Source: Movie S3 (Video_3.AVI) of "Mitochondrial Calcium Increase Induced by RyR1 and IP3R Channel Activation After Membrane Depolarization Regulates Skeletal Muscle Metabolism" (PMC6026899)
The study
The authors isolate adult muscle fibres from the flexor digitorum brevis of C57BL6/J mice, depolarise the plasma membrane with high potassium or electrical stimulation, and study mitochondrial calcium, mitochondrial membrane potential and oxygen consumption.

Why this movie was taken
To compare mitochondria under the fibre surface (subsarcolemmal; first 5 µm) with those deeper, between myofibrils. The muscle was electroporated in vivo with the mitochondrial calcium sensor CEPIA3mt (brighter when calcium rises) and fibres were isolated a week later. Single panel; fluorescence change is in pseudo-colour, with no colour scale in the frames. BTS blocks contraction. The matching experiment uses 65 mM potassium; the methods give about 50 s of baseline before stimulation and one x,z image per second, but neither is confirmed for this file. No clock or scale bar is seen.

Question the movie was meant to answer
Does mitochondrial calcium change after depolarisation, and how do timing and size compare between regions of the fibre?

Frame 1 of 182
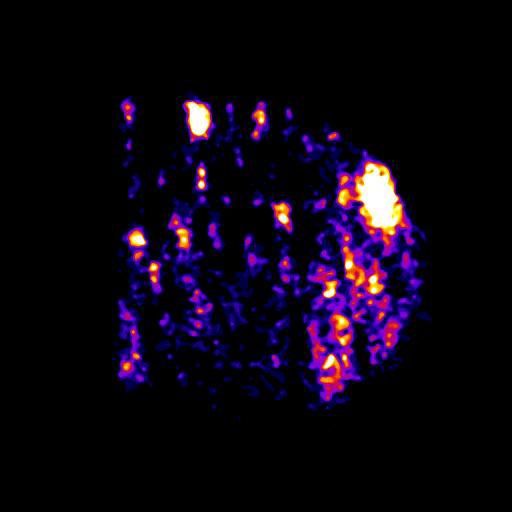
This is one adult fast-twitch muscle fibre from the mouse foot, seen in an x,z section, with CEPIA3mt in the mitochondrial matrix reporting calcium there. Its mitochondria form two pools: subsarcolemmal ones clustered beneath the surface membrane, often near nuclei and capillaries, and intermyofibrillar ones threaded between the contractile bundles, beside the sites where the sarcoplasmic reticulum releases calcium. Normally, depolarisation spreads down the T-tubules, the voltage sensor Cav1.1 opens RyR1, and calcium floods the cytosol. Mitochondria can take some up through the uniporter, driven by their membrane potential, and matrix calcium then stimulates oxidative metabolism. The experiment asks whether both pools take up calcium on depolarisation, and whether they do so equally and at the same time; BTS blocks the myosin motors, so the fibre should stay still.

The fibre is probably at rest, before potassium is added. Large, intense mitochondrial clusters sit at its periphery, while the interior holds scattered small groups and much weakly reporting space. This patchiness cannot be read as resting calcium alone: mitochondrial density, uneven sensor expression after electroporation and signal loss with depth also contribute. The brightest clusters are already near display saturation, so a further rise there could be hidden.

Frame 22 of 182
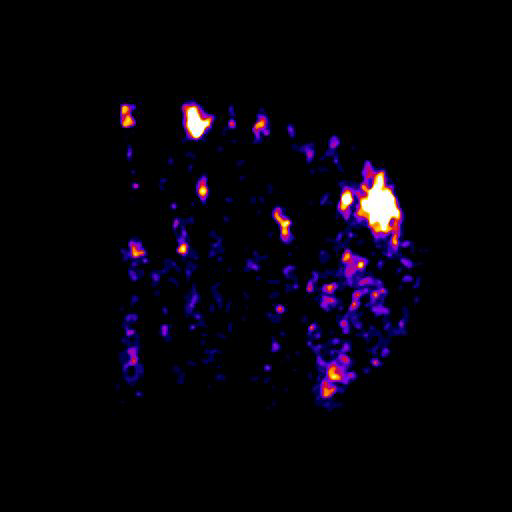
The fibre is probably still at rest: neither mitochondrial pool shows a calcium rise, and if the film runs at one image per second with the usual baseline, this is well before potassium. CEPIA3mt instead dims in both pools. The overall signal falls to about half by frame 11, recovers slightly near frame 16, then sinks again. The faint deep groups lose most, but the saturated core of the large peripheral cluster also shrinks by about a third, so the dimming is not confined to weak mitochondria.

A real fall in matrix calcium is an unlikely cause. In other work this sensor has low affinity, around 10 µM, so at resting matrix levels little of it is calcium-bound and there is little signal to lose. Bleaching by repeated scanning is more likely. The fibre also settles a little along the depth axis in the first ten frames, and a change of focus would explain the brief recovery better than bleaching alone. A later rise would have to be judged against this falling baseline.

The main mitochondrial groups otherwise stay in place relative to one another, as expected of mitochondria held between myofibrils in an uncontracted fibre.

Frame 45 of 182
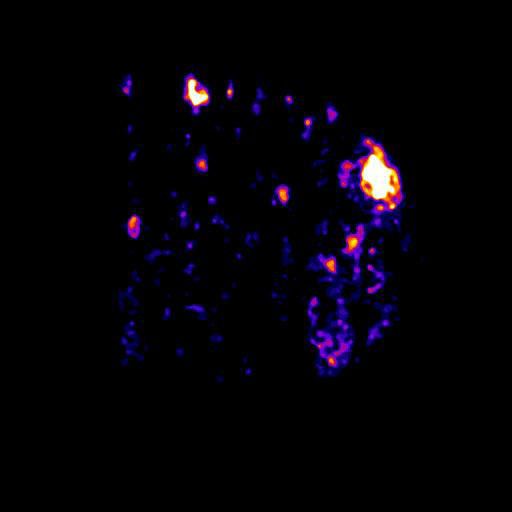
Neither mitochondrial pool shows a calcium rise yet. CEPIA3mt flickers within individual groups and keeps dimming in both: the saturated centre of the large peripheral cluster shrinks by roughly a quarter, and the faint interior groups lose proportionally more. Slow bleaching still explains this better than calcium leaving the matrix.

The new event is mechanical. After holding position through frame 43, the whole fibre jumps along the depth axis within two frames, toward its upper surface, by a little under a tenth of its visible thickness. Surface and deep mitochondria move by nearly the same amount, so the fibre is displaced as a unit. Shortening would usually thicken the fibre or rearrange its mitochondria, so this gives no sign of contraction escaping BTS.

Adding the potassium solution could have nudged the fibre or the focus, and the timing roughly suits the usual baseline, but this is a guess. If potassium has arrived, matrix calcium has not visibly responded. The overall signal falls only slightly across the jump, so moving along this axis by itself changes brightness little.

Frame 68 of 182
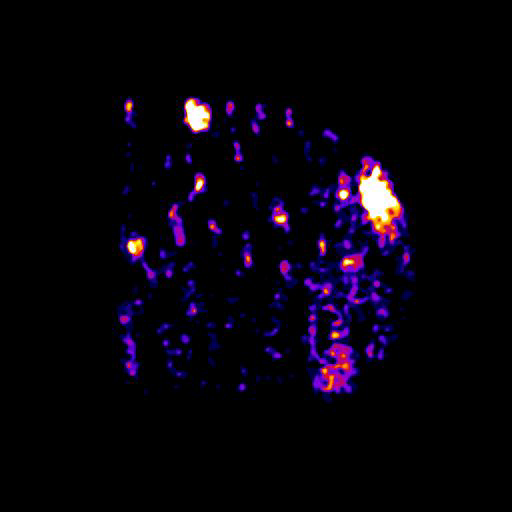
Matrix calcium is probably now rising in both mitochondrial pools, the first reversal of the slow dimming. CEPIA3mt brightens in the small group beside the large peripheral cluster by about frame 49, and that cluster's saturated core has grown by about half by frame 68. Deeper groups strengthen over the same frames, and many faint interior mitochondria become visible. Bleaching cannot produce this gain.

The likely route is potassium depolarisation: Cav1.1 opens RyR1, and the uniporter draws the released calcium into the matrix. With a low-affinity sensor, a visible rise suggests that matrix calcium has climbed well above rest. The gradual build-up could reflect potassium spreading into the T-tubules, or uptake continuing to outpace extrusion.

Neither pool clearly leads: surface and deep groups turn upward within a few frames of each other, at about frames 44–50. Saturation of the surface clusters prevents comparison of amplitudes. The fibre meanwhile settles back toward the position it held before the jump, recovering about three-quarters of it, with no clear contraction. It is already brighter than it was just before the jump, so returning to its old position cannot by itself explain the gain, although sideways drift could add to it.

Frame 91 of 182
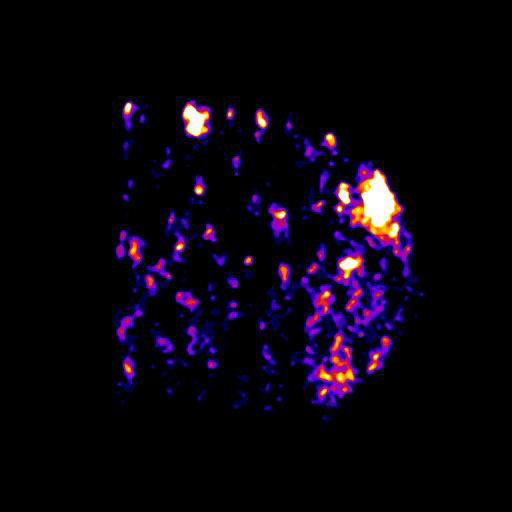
Matrix calcium probably keeps climbing in both mitochondrial pools, as their gain in CEPIA3mt signal builds gradually, with no sharp peak. Dim intermyofibrillar mitochondria beneath the large peripheral cluster become numerous and brighter, most clearly from about frame 79, while that cluster's saturated core and margin spread and a small group near the surface gains an intense core by frame 91. The fibre has now almost returned to the depth it held before the jump at frames 43–45, which gives a fair comparison: at nearly the same position, the overall signal is about twice as strong as just before the jump. Displacement in depth therefore explains the rise poorly; sideways drift or matrix alkalinisation could still contribute.

In other work, Cav1.1 inactivates during prolonged depolarisation and calcium release wanes. Continued matrix gain would then suggest that uniporter uptake still exceeds the slow efflux through the sodium–calcium exchanger NCLX, though potassium may also still be equilibrating in the T-tubules.

The response is uneven: some groups on the opposite side of the fibre flicker or dim while the interior beside them gains. This may reflect mitochondria moving through the section, and it leaves the relative size of the gain in the two pools unresolved.

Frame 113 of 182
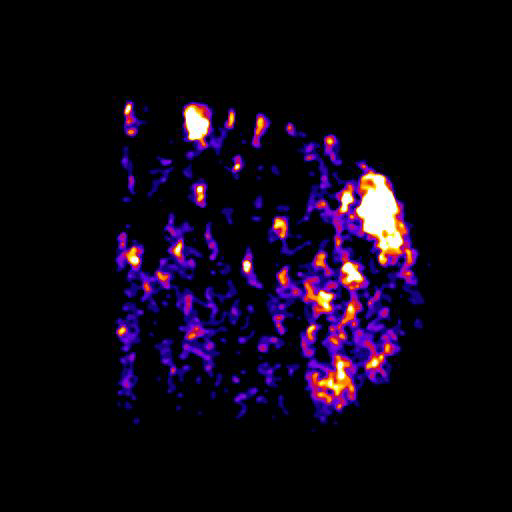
Mitochondria in both pools probably go on gaining calcium, about a minute after the rise began if the film runs at one image per second. In the large subsarcolemmal cluster, CEPIA3mt saturation spreads into areas that were below it at frame 91. The intermyofibrillar groups beneath strengthen unevenly from about frame 102, and by frame 113 faint mitochondria are visible through much of the interior, including the opposite side where some had dimmed. The faint signal steps up at frame 113 in many places at once, so this is not the flicker of single groups.

Such persistence suggests that calcium entry still exceeds efflux, which would require enough membrane potential to drive the uniporter; this movie does not measure that potential. Matrix phosphate, which buffers calcium in other mitochondria, could help make the rise slow.

Small superficial groups mostly flicker without a large steady gain, so the response is not uniform. The fibre drifts slightly deeper without visible contraction, and groups reshape between frames, so sideways movement remains a confounder. The spacing between mitochondrial groups has begun to widen by one or two per cent in depth, which could mean slight swelling. Saturation still prevents ranking the pools by size.

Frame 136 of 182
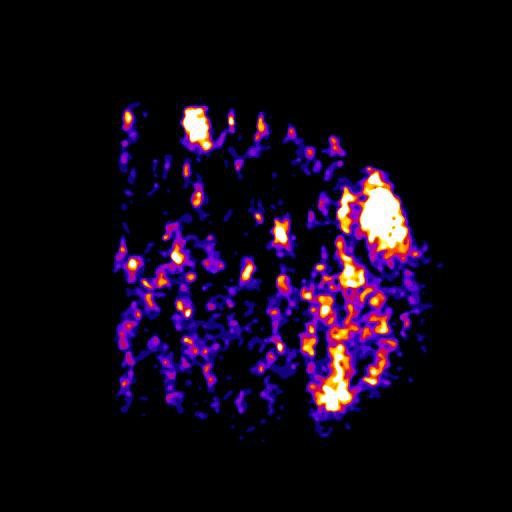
Matrix calcium probably rises again in both mitochondrial pools, then begins to level off. The gain is steepest up to about frame 121, when CEPIA3mt brightens nearly together in the interior, on the opposite side and in the small superficial groups; from about frame 130 most regions change little. The saturated core of the large subsarcolemmal cluster also keeps spreading, by roughly a sixth over the interval, so the surface pool is still gaining. The deepest large group flickers strongly, with dips near frames 124 and 130, then holds a broad saturated core through frames 131–136.

A rise shared by surface and interior suggests a common drive, such as sustained calcium release, with uniporter uptake still exceeding efflux. The flattening could mean that efflux is catching up or that release is waning. Local differences in membrane potential, uniporter capacity or calcium supply could explain why the deepest group strengthens late. That group may lie near the fibre's underside, so calling it intermyofibrillar is uncertain, and its late gain does not establish a lag between pools.

The fibre again drifts slightly deeper without clear contraction, while its groups continue to spread apart slightly; sideways movement could still contribute, although a gain in so many regions at once favours a real signal rise.

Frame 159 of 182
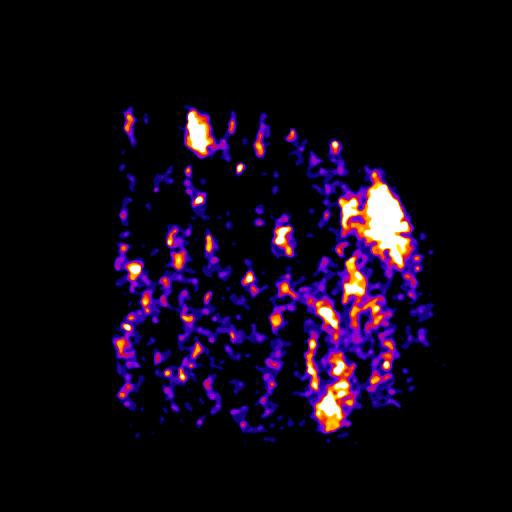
Matrix calcium probably approaches a plateau: neither mitochondrial pool shows a sustained further gain or a clear fall. In the deepest large group, CEPIA3mt fluctuates, with its saturated core broken up near frames 144 and 151 and compact again by frame 159, so the late deep rise noted earlier has not visibly continued. The column above it and the interior groups brighten and fade without a consistent direction, while the large subsarcolemmal cluster stays saturated.

A sustained level would fit uniporter uptake now roughly matched by efflux, perhaps as calcium release wanes and NCLX works faster at higher matrix calcium. Bleaching could instead be hiding a slow continuing rise. The lack of a collapse in signal argues against wholesale calcium loss, as through broad opening of the permeability transition pore.

The fibre drifts slightly deeper again, with its main groups keeping nearly the same spacing and no clear contraction. Saturation and flicker still prevent comparison of timing or amplitude between pools.

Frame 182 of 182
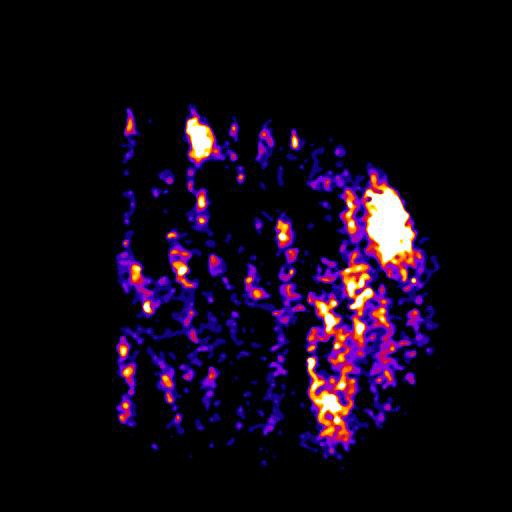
Matrix calcium probably stays raised to the end of the film, with no clear recovery in either mitochondrial pool. The saturated core of the large subsarcolemmal cluster in CEPIA3mt spreads slightly. The deep column below it fluctuates, then looks more continuously bright in frames 178 and 182, while the deepest group's saturated core breaks into smaller spots. Because these changes run in opposite directions, they fit a plateau better than a renewed rise. Several fainter groups, in the interior and near the surface, sag by roughly a tenth, which continued bleaching could produce. Intermyofibrillar groups on the opposite side brighten and fade between frames, which low signal and slight movement through the section explain more simply than calcium oscillations.

If potassium is still present, sustained depolarisation could keep cytosolic calcium modestly raised, with uniporter uptake balancing efflux. Slow efflux alone could also hold calcium in the matrix after release wanes.

The fibre drifts slightly deeper without visible contraction. Overall, both pools probably gained calcium gradually after the presumed depolarisation, starting within a few frames of each other, but saturation, bleaching and drift leave the relative size of their responses unresolved. Whether this calcium increased respiration is not shown.

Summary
This muscle fibre holds mitochondria beneath its surface membrane and between its myofibrils. Depolarisation normally makes the sarcoplasmic reticulum release calcium, and mitochondria take some up through the uniporter, driven by their membrane potential. CEPIA3mt dimmed in both pools from frames 1 to 45, probably mainly by bleaching. The whole fibre jumped along the depth axis at frames 43–45, perhaps when potassium was added, then settled back by about frame 91. From about frames 44–50 matrix calcium probably rose, as both pools brightened. The gain built through frames 91 and 113, steepened to about frame 121 and flattened near frame 130. The signal then stayed high to frame 182, which fits uptake balanced by efflux. If one frame is one second, the rise took about 80 s.

Position does not explain the rise. The fibre lay at nearly the same depth at frames 30–43 and 91, yet its overall signal was about twice as strong at frame 91, and the jump itself changed brightness little. A companion recording from another fibre, at one image per second, has a similar course: early dimming, an upturn near 45 s and a plateau near 130 s.

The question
The movie answers partly. Mitochondrial calcium probably rises after the presumed depolarisation in both regions. By frames 132–136 the saturated core of the large surface cluster is more than twice its area just before the jump, and deep groups are several times brighter, despite expected bleaching. The rise is slow and sustained, with no clear recovery; some fainter groups sag by about a tenth at the end.

Onset shows no clear leader: surface and deep regions turn upward within about six frames of each other, a spread too small to rank given the flicker. The surface cluster goes on gaining through frame 136, so the deepest group's strong signal at frames 131–136 is not a separate late phase of the deep pool. Size is not resolved, because the surface clusters are saturated while the display cuts off the faintest deep signal, which exaggerates its proportional gain. The moment of potassium addition is not marked.

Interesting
First, the fibre probably thickens. Spacing between mitochondrial groups grows by about 8% in depth and 3–4% in width from start to end, with most of the growth after the jump. Potassium chloride entry with water could cause this; muscle volume changes are classic evidence that chloride enters the fibre [PMC5371556]. Slight shortening despite BTS is the alternative. Confidence is moderate for the change, low for its cause. Fibre volume and sarcomere length could be measured with a membrane dye, using solutions with a constant potassium–chloride product.

Second, the signal does not clearly recover by frame 182. This could mean continuing uptake or slow NCLX efflux. In the companion fibre, the membrane-potential dye TMRE falls while matrix calcium stays on its plateau, so the drive for uptake may weaken too, although depolarising the surface membrane also lets TMRE leave a cell. Confidence is moderate for persistence, low for mechanism. Washing out potassium, blocking the uniporter or NCLX, and a pH control would separate these.

Third, the strongest signal, including the large cluster and the column below it, stays on one side of the fibre throughout. It may mark a mitochondria-rich zone near a nucleus or capillary, as known for peripheral mitochondria [PMC8554132], or a myonucleus that took up the plasmid. The opposite margin is straight rather than rounded, so the section may not span the whole fibre. Confidence is high for the pattern, low for its cause. A nuclear stain and an expression-independent mitochondrial dye would test it.

